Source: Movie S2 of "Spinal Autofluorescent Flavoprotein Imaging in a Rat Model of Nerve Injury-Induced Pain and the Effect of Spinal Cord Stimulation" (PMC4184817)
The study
The authors partially ligate the left sciatic nerve of adult male Sprague Dawley rats (Seltzer model of neuropathic pain). About 14 days later they anaesthetise the rats, expose the spinal cord by laminectomy at T13, and image metabolic activity in the superficial dorsal horn.

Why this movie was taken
It is a recording from one nerve-injured rat before, during and after innocuous palpation of the sole of the left hind paw (1 Hz for 10 s). No dye is used: the signal is intrinsic green flavoprotein fluorescence under blue light, which brightens when flavoproteins are oxidised. Single panel, 512 x 512 pixels, dorsal surface of the cord. Frames are subtracted ΔF/F images, so grey means little change from the pre-stimulus baseline, white an increase and black a decrease; the matching figure uses -0.75% to +0.75%. In another figure of the paper the upper half is left and the lower half right, with a dural vein in the centre; that this movie has the same orientation is likely but not stated. Frame interval and scale are not given for the movie.

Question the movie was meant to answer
Does fluorescence of the dorsal cord change with gentle touch of the paw in a nerve-injured rat, and if so when and on which side?

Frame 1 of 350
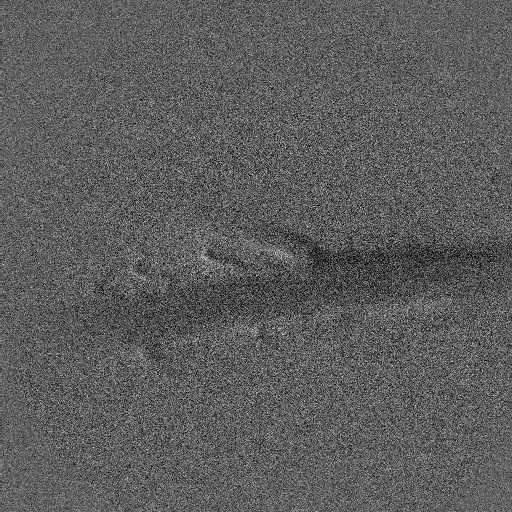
The dorsal horn on each side of the lumbar cord receives sensory axons from the hind paw of the same side. Normally, gentle touch drives large myelinated Aβ afferents, which mostly end in the deeper laminae, while local inhibitory interneurons limit their access to the superficial pain circuits. In other work, nerve injury weakens that inhibition and sensitises dorsal horn neurons, so touch can recruit them. Firing neurons spend ATP on ion pumping and take calcium into their mitochondria; faster electron transport then oxidises flavoproteins, which fluoresce more. The palpation tests whether touch alone raises this metabolic signal on the injured side.

The cord appears to be at rest: apart from noise, the parenchyma on both sides stays near its baseline fluorescence, with no patch of raised oxidation in either dorsal horn. The exception follows the midline, where the probable dural vein and its branches are darker, with paired light and dark edges. Flavoproteins are unlikely to explain this; blood absorbs both the blue excitation and the green emission, so a small change in vessel filling, or breathing and pulse shifting the vessel relative to the baseline image, would do it. Signals hugging the vein therefore cannot be read as neuronal metabolism.

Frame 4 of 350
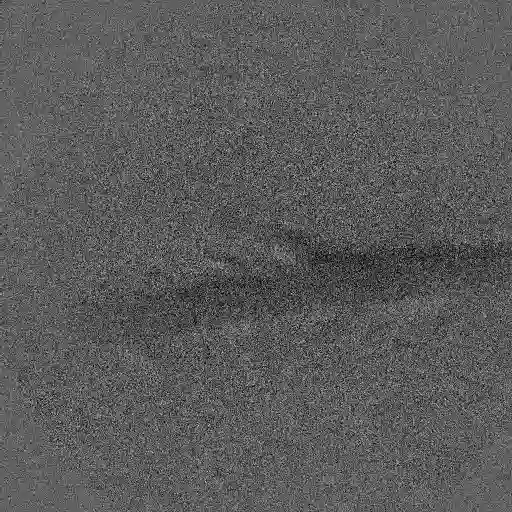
The cord moves briefly and returns, while neither dorsal horn changes its metabolism. Paired light and dark edges sharpen along the vein's side branches on both sides of the midline, then almost fade. Most pairs have the same order, light on one flank and dark on the opposite flank, as expected if the cord and its surface vessels shift together relative to the baseline image. Breathing or the pulse probably drives this; without a frame interval, the two cannot be separated.

The midline vein behaves differently: its broad dark band outlasts the branch edges. Displacement alone therefore explains it poorly, and more absorbing blood in the vein than at baseline is the likelier cause, although some residual shift may contribute along its margins.

Away from the vessels, the parenchyma on both sides stays near baseline, with no sustained patch of flavoprotein oxidation. A touch response would need to outlast this movement and lie clear of the vessels.

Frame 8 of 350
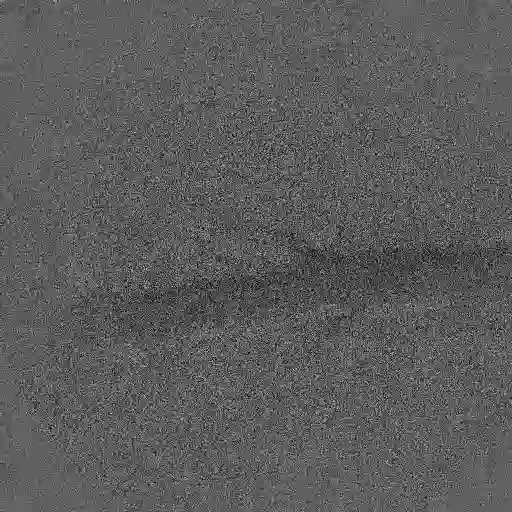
The cord makes a second brief excursion and settles again, with no sign of a metabolic response in either dorsal horn. The small surface vessels on both sides of the midline regain sharp light and dark flanks, hold nearly the same pattern for two frames, then almost lose it. This return to a similar position favours a repeating mechanical driver, probably breathing or the pulse, over a neuronal event; flavoprotein oxidation should form a diffuse patch within grey matter rather than trace vessel walls.

The midline vein responds partly in step: one margin darkens sharply during the excursion and the whole band is fainter afterwards. Movement therefore contributes more to its contrast than the earlier note allowed, although the broad darkness that remains still fits a change in blood content.

The parenchyma away from the vessels stays within noise of baseline on both sides, so these frames give no evidence that touch has recruited the dorsal horn.

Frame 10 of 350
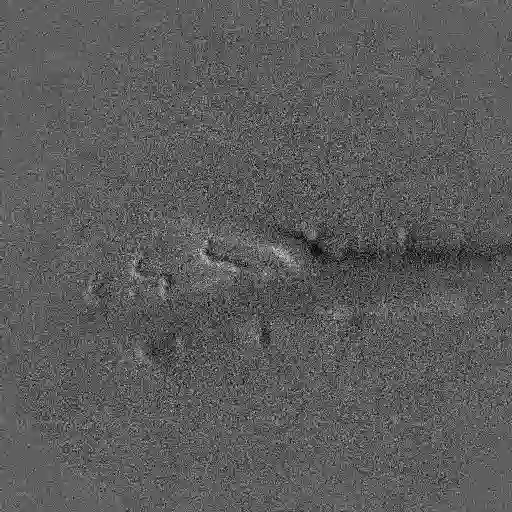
The cord makes a third abrupt excursion, again without a metabolic response in either dorsal horn. Its small surface vessels are nearly invisible at first, then regain sharp light and dark flanks within one frame, in a matching order on both sides of the midline. This recurrence strengthens the case for a rhythmic mechanical driver such as breathing, although the pulse, sampled slowly, could look the same.

The midline vein keeps its broad dark band while the branch edges are absent, so extra absorbing blood still fits that part. During the excursion, the darkness narrows toward one margin along part of the vein and weakens along the rest. Displacement probably adds to the pattern, and venous filling may also vary with breathing.

The light patch beside the vein's fork is not good evidence of flavoprotein oxidation: it appears suddenly next to a dark counterpart, as a shifted vessel would. Parenchyma away from the vessels stays near baseline on both sides.

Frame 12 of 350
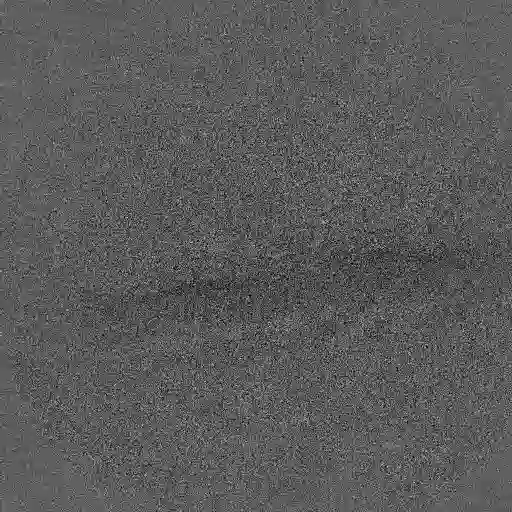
The cord completes its third excursion and returns close to its baseline position, still without a metabolic response in either dorsal horn. The surface vessels show their strongest light and dark flanks one frame after the displacement appeared, then lose them almost completely in the next. An excursion lasting about two frames and recurring every few frames fits a rhythmic push such as breathing, though a slowly sampled pulse remains possible.

The light patch beside the vein's fork disappears together with the vessel edges, supporting displacement over flavoprotein oxidation, which should not reverse in step with vessel movement.

The midline vein loses its sharp dark margin, so much of that contrast came from movement or filling tied to the same cycle. A faint, diffuse dark band remains along the midline without clear paired edges; slightly more absorbing blood there is the likelier cause. The parenchyma on both sides stays within noise of baseline.

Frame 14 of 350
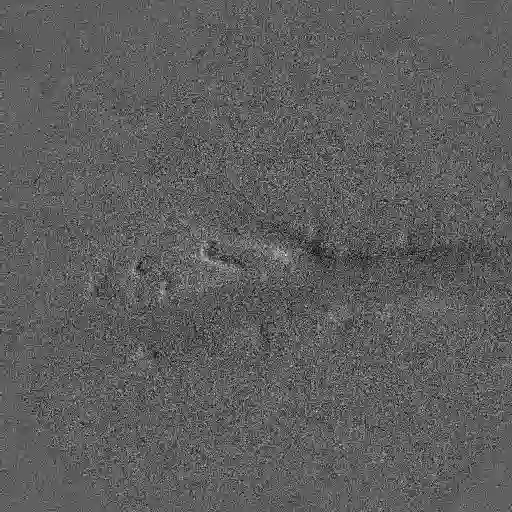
The cord makes a fourth abrupt excursion, with no metabolic response in either dorsal horn. Its surface vessels are nearly invisible for two frames, then regain light and dark flanks in a single frame, and the light patch returns beside the vein's fork. The last two onsets are four frames apart and the earlier excursions fit similar spacing, so the driver looks regular. Breathing remains the leading guess, but a slowly sampled pulse could also produce this rhythm.

The diffuse midline darkness does not simply persist beneath these edges. It largely disappears beyond the fork, where fine paired edges replace it, but remains along the undivided vein. The band is therefore less steady than I suggested: venous filling probably varies with the same cycle, although displacement could also reshape it.

Faint light areas on the probable right side lie near small vessels and are too weak and brief to count as flavoprotein oxidation. The remaining parenchyma stays near baseline.

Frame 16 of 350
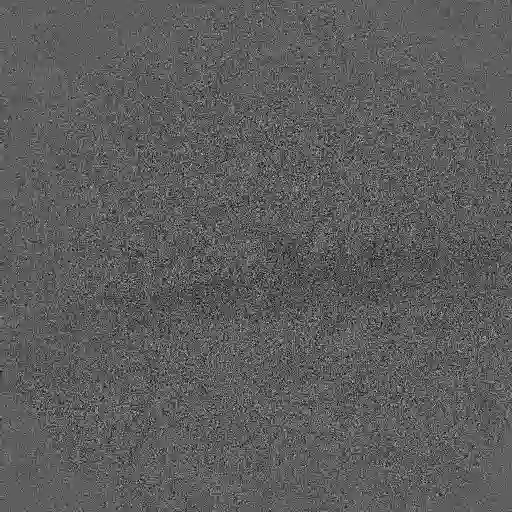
The cord completes its fourth excursion and settles back near its baseline position, still with no metabolic response in either dorsal horn. The surface vessels repeat the third cycle: weak edges at onset, the strongest light and dark flanks one frame later, then almost none. A displacement repeating every four frames with the same course points to a regular driver, still probably breathing, though a slowly sampled pulse remains possible.

The faint light areas on the probable right side sharpened into light and dark pairs along small vessels, then vanished with the other edges, so they came from displacement rather than flavoprotein oxidation.

The midline vein loses its sharp dark margin, leaving a faint, diffuse darkness that again extends beyond the fork, much as after the third excursion. Some of it was visible on the probable right side of the fork even at peak displacement, so my earlier statement that it largely disappears there was too strong. Slightly more absorbing blood is a plausible cause. The remaining parenchyma stays within noise.

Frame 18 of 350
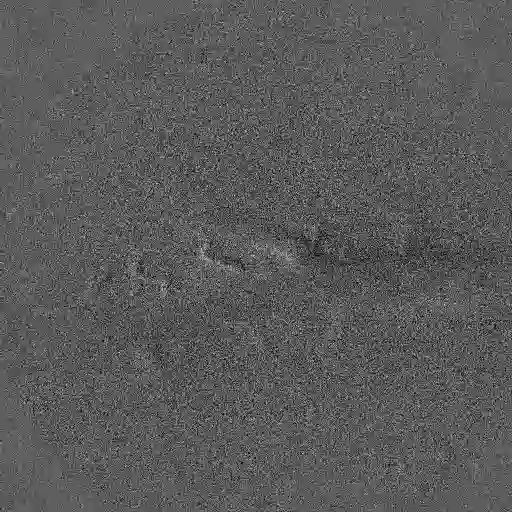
The cord makes a fifth abrupt excursion, and neither dorsal horn shows a metabolic response. Its surface vessels stay nearly invisible for two frames, then regain light and dark flanks, and the light patch returns beside the vein's fork. This onset again comes four frames after the last, so the rhythm now spans three evenly spaced onsets. Paw palpation is also rhythmic, but the recording starts before it and the cord has moved this way since the first frames, so breathing or a slowly sampled pulse remains likelier.

The midline vein keeps a faint, diffuse darkness beyond its fork between excursions; at onset the darkness concentrates along the undivided vein. That repeats the previous cycle and fits displacement combined with a cyclic change in venous filling.

A faint light strip beside the vein, on the probable right side, barely exceeds noise and shifts between frames. Hugging a vessel, it is weak evidence of flavoprotein oxidation.

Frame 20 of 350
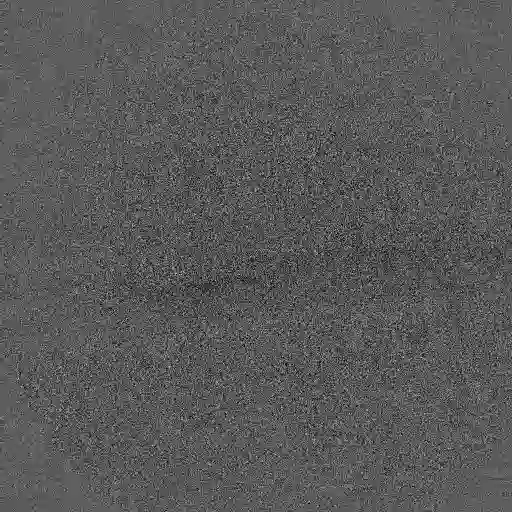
The cord completes its fifth excursion and settles back near its baseline position, with no metabolic response in either dorsal horn. Its vessels again show weak edges at onset, strong light and dark flanks one frame later, then almost none, so the driver still looks regular and is probably breathing.

Beyond the fork, the tissue beside the vein on the probable right side brightens at peak displacement, then turns faintly dark in the same place as the cord settles. This makes my earlier preference for extra absorbing blood there less secure: if the baseline averages several cycles, the resting cord would leave a faint inverse of its displaced image. Local blood volume falling and refilling with each cycle could do the same. The undivided vein stays dark in both phases, though only faintly at rest, so simple inversion does not explain it and some added blood remains plausible.

Parenchyma away from the vessels stays within noise.

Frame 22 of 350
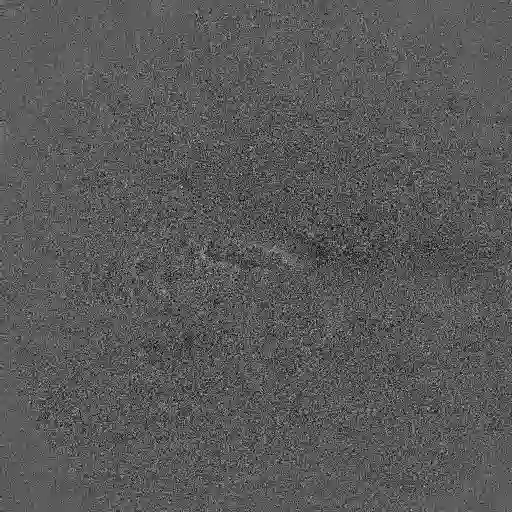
The cord makes a sixth excursion, and neither dorsal horn shows a metabolic response. It stays near its resting position for one more frame, then the light patch returns beside the vein's fork with fine light and dark pairs around it. This is the fourth onset in a row at a four-frame interval. Such regularity would suit a ventilator or steady anaesthetised breathing, though a slowly sampled pulse is still possible.

Beyond the fork, the faint dark band on the probable right side persists through rest, then gives way to vessel edges as the cord moves, repeating the reversal seen last cycle. The undivided vein nearly loses its darkness just before this onset and regains it with the movement. My statement that it stays dark in both phases was therefore too firm: its contrast also follows the cycle, leaving less need for a lasting gain in blood.

A weak light strip beside the vein before onset does not persist, so it is not evidence of flavoprotein oxidation.

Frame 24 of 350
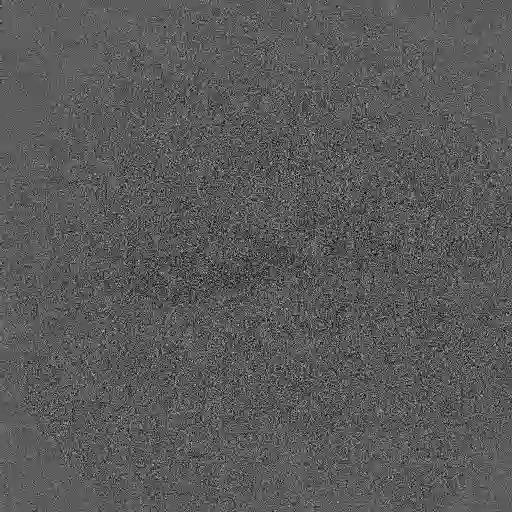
The cord completes its sixth excursion and returns to rest within one frame, with no metabolic response in either dorsal horn. Its vessels follow the established course: weak edges at onset, then strong light and dark flanks, then almost none. The light strips beside small vessels on the probable right side vanish with them, so they reflect movement or blood rather than flavoprotein oxidation.

Beyond the fork, tissue that was light at peak displacement again turns faintly dark at rest. The undivided vein goes from its darkest to nearly baseline in that same single frame, which argues against a lasting gain in blood. A hint of light where the fork had been darkest, barely above noise, would fit a baseline averaged over several cycles, whose inverse shows at rest. Venous filling that rises and falls with each probable breath could still contribute. Parenchyma away from the vessels stays near baseline.

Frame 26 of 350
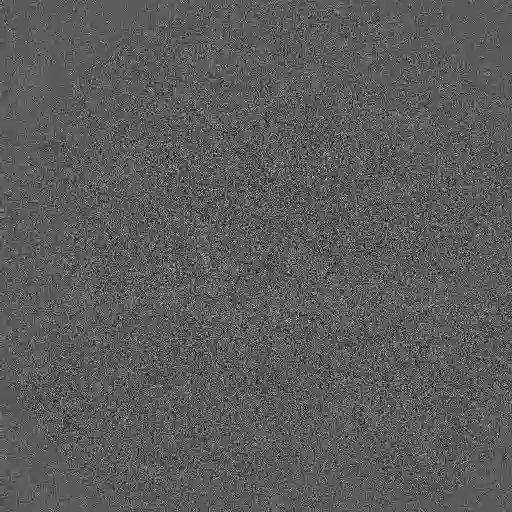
The cord passes through the resting part of its cycle, with no metabolic response in either dorsal horn. For one frame the vein's margin beyond the fork darkens along a narrow line and a small light spot appears, then both vanish. The spot lies at the fork itself, where every earlier excursion was darkest, rather than inside the fork where the light patch used to be. This is therefore a weak inverse of an excursion, not a seventh excursion in the usual direction. The nearly featureless frame that follows comes four frames after the last weak-edged onset, so the rhythm need not have changed.

The darkness of the undivided vein, strong in the first frames, has weakened from cycle to cycle and is now almost gone at rest. A slow settling of the cord, or a slow fall in absorbing blood, would do this beneath the fast movement. If the baseline averages a period of such drift, the resting cord would cross it while displaced frames still show edges.

A diffuse light strip beside the vein on the probable right side comes and goes with this inverse pattern, so displacement or a brief fall in local blood explains it better than flavoprotein oxidation.

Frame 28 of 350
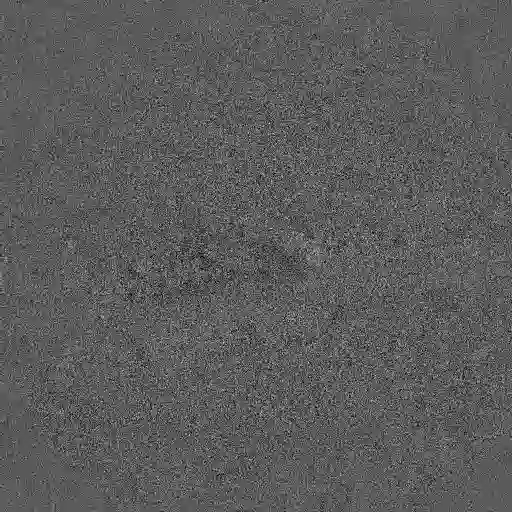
The cord makes another strong excursion and settles within one frame, with no metabolic response in either dorsal horn. Its vessels develop pronounced light and dark flanks directly from a nearly featureless state. This peak falls four frames after the last strong one, so the rhythm has held; the weak edges that used to announce each excursion have faded into the baseline.

As the cord settles, tissue around the fork changes from light to dark, while the spot that was darkest at the fork becomes faintly light. This inverse at rest is now seen more plainly than a few cycles ago, whereas the flanks at peak displacement are somewhat weaker. A baseline that simply averages several cycles would leave a constant inverse; a growing one fits a slow drift of the cord, or slowly falling blood content in the vein, beneath the fast movement. The light spot is therefore not evidence of flavoprotein oxidation, and parenchyma away from vessels stays within noise.

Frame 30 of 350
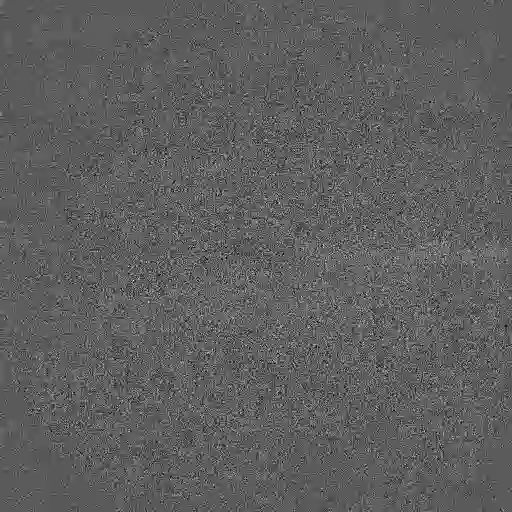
The cord stays in the resting part of its cycle, with no convincing metabolic response in either dorsal horn. In one frame the vein's margin beyond the fork darkens and the spot at the fork lightens, then both almost vanish. This has the opposite order to the strong excursions, so it is the resting inverse again, slightly stronger than one cycle ago, and not another push. The strong excursions themselves still come every four frames, which leaves breathing or a slowly sampled pulse as likely drivers and gives no sign yet of paw palpation reaching the cord.

A light strip remains along the undivided vein after the inverse fades. The vein was dark when the recording began, so it has now crossed its baseline. Its narrow path suggests less absorbing blood or slow displacement rather than flavoprotein oxidation in grey matter. The parenchyma also becomes slightly lighter in the last frame, equally on the two sides; a touch response from one paw should favour one side, so this is not good evidence of activation.

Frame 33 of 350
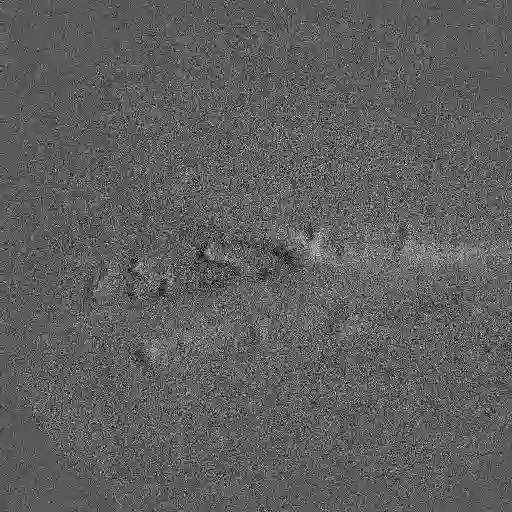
The resting cord now lies clearly on the opposite side of its baseline, with no convincing metabolic response in either dorsal horn. It first makes one more excursion in the usual direction, weaker than before and four frames after the last; the light and dark flanks then reverse at the fork and along small vessels, and the reversal strengthens in the next frame. The reversed pattern has grown a little at each rest for several cycles, while the size of the fast movement has hardly changed. A slow, steady drift of the cord or its focus explains this better than a sudden change of breathing, posture or paw contact.

The undivided vein turns dark during the excursion and distinctly light at rest, continuing its gradual lightening since the first frames. Slow displacement or a slow fall in venous blood could each do that. Light areas on the probable right side sit beside dark vessel edges and are not evidence of flavoprotein oxidation. Away from the vessels the two sides remain similar and close to baseline.

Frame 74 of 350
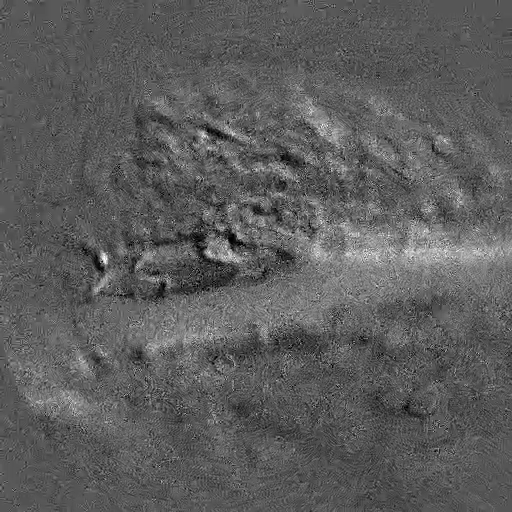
The cord is now being jerked in a larger, different way. Within a single frame, tissue across the probable left, injured side develops a coarse relief of paired light and dark edges, with a weaker relief on the right; it nearly fades over about five frames, then returns. Oxidation driven by firing neurons should build and decay smoothly in grey matter, so displacement explains the relief better. Two abrupt pushes several frames apart, unlike the earlier four-frame rhythm, suggest that palpation of the left paw has begun and is moving the spine, directly or through a reflex twitch; two pushes are too few to be sure.

Parenchyma on the left was already slightly lighter than on the right before the first push, and does not brighten further with it. The right side dims in the same frame as the push. A change that quick, on that side, is more likely movement or altered lighting of the cord than metabolism.

The undivided vein has lightened steadily up to this point. During a push its bright edge broadens into even lightness across the whole trunk. The smooth light strip between that edge and the dark band on the probable right was dark in the first frames, so it is probably the vein itself, holding less blood or shifted, rather than grey matter.

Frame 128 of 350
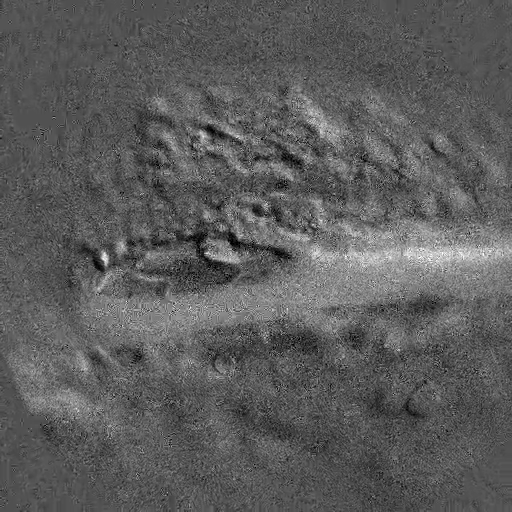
The cord is jerked in a regular series: since the first push, seven bouts of movement have passed, about nine frames apart, and an eighth is building. A hand pressing the paw once a second would produce such a train, and the earlier fast rhythm, with a period of about four frames, cannot. The bouts are therefore probably the palpation itself, transmitted through the limb and spine or through a withdrawal reflex, although contact with the paw is not shown.

The relief on the probable left, injured side returns in nearly the same pattern with each bout and usually falls to a quarter of its peak or less between them. Oxidation from touch-driven firing should survive those quiet phases. In them the left parenchyma remains faintly and diffusely lighter than the right, but no lighter than just before the first bout, so the probable touches add no clear sustained oxidation.

The midline has a more lasting change. The light strip along the undivided vein and the dark band on the probable right persist throughout the cycle and sharpen together when the relief is weak, as opposite margins of one shifted structure would. Between them the smooth strip, probably the vein itself, stays slightly light at most phases; less absorbing blood could explain that, with displacement contributing.

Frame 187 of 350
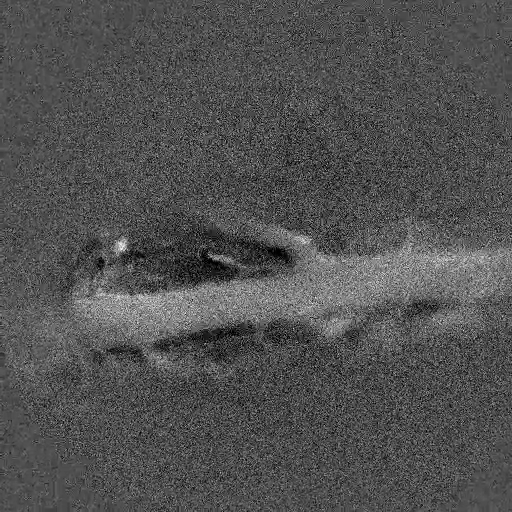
The cord has stopped being jerked. Two more bouts followed the one that was building, making ten in all, about nine frames apart, and then only the fast rhythm remained. Ten bouts match the ten touches of a palpation at 1 Hz for 10 s, so the series very probably marks the stimulus; if so, about nine frames pass per second. The smooth parenchyma on the probable left, injured side confirms that the relief was displacement.

As the movement ends, the left dorsal cord begins to lose fluorescence. Lateral to the fork it was slightly lighter than baseline just after the last bout; within about fifteen frames it falls below it, and it is now faintly and diffusely dark through every phase of the fast cycle. The right side falls less over the same interval. Added blood or flavoprotein reduction after activity could do this, but the change is still small and a slow drift is not excluded.

The probable dural vein is now light across its trunk and along its fork, while tissue inside the fork and beside the right margin stays dark. Lightness throughout the vein suggests less light-absorbing blood inside it, with displacement or a focus change contributing at the margins. Its short side branches brighten and fade with the fast rhythm, which is now slightly quicker than before the bouts.

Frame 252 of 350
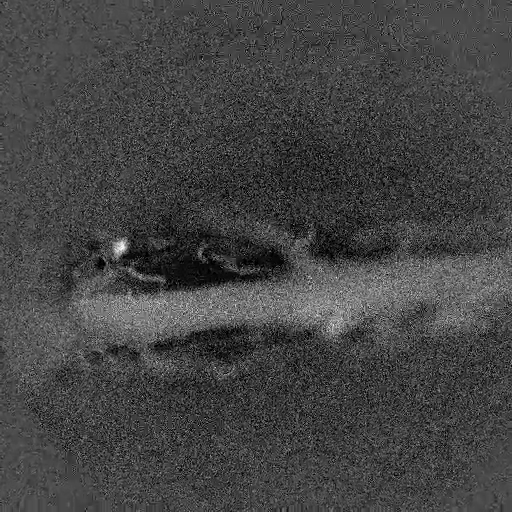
The dorsal cord has slowly lost fluorescence on both sides, and the loss is about twice as deep on the probable left, injured side. The faint darkening lateral to the fork is now a broad, diffuse patch that persists through every phase of the cycle, so displacement explains it poorly. Farther from the midline the two sides have faded about equally, so the left-sided excess is local to tissue near the vein. This is the opposite sign to flavoprotein oxidation. More absorbing blood in small vessels or a shift of flavoproteins toward their reduced form could produce it; in brain tissue a slow dark phase can follow an activity-driven brightening (PMC5130181), and blood absorbs the green emission (PMC5759369). Here the left side was only slightly lighter than the right during the probable palpation, and already so before it. Photobleaching could lower both sides, though less readily the left-sided excess.

Tissue inside the fork and along the vein's left margin has also darkened, while the vein, its side branches and fine vessels inside the fork stay light. This contrast suggests less blood in those surface vessels, perhaps with some lasting displacement. The dimming began as the ten bouts of movement ended, which fits a late effect of touch, but timing alone cannot separate it from drift or bleaching.

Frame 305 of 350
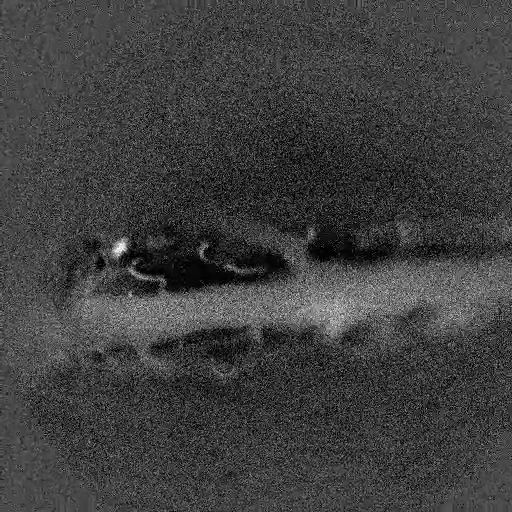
The dorsal cord continues to dim, most on the probable left, injured side. The loss does not run straight: both sides regain part of their fluorescence for about ten frames soon after the last note, then fall again and end lower. The diffuse left patch keeps its place and deepens by roughly a third, and the right stays about half as dark. A rebound shared by both sides suggests a cord-wide change, perhaps in blood volume or lighting, on top of the left-sided excess. With no sign of flavoprotein oxidation, added parenchymal blood or lasting flavoprotein reduction remains possible for that excess; slow photobleaching may lower both sides.

Around the vessels, tissue inside the fork and along the undivided vein's left margin darkens further, while fine vessels there stand out lighter, and the trunk brightens where a right-sided branch joins. Less blood in surface vessels could explain the light ones, but not by itself their darkening flanks. I gave too little weight to focus: if the cord rose or sank slightly, blur would lighten dark vessels and darken tissue beside them. Displacement probably contributes too, so this contrast is not evidence of dorsal horn metabolism.

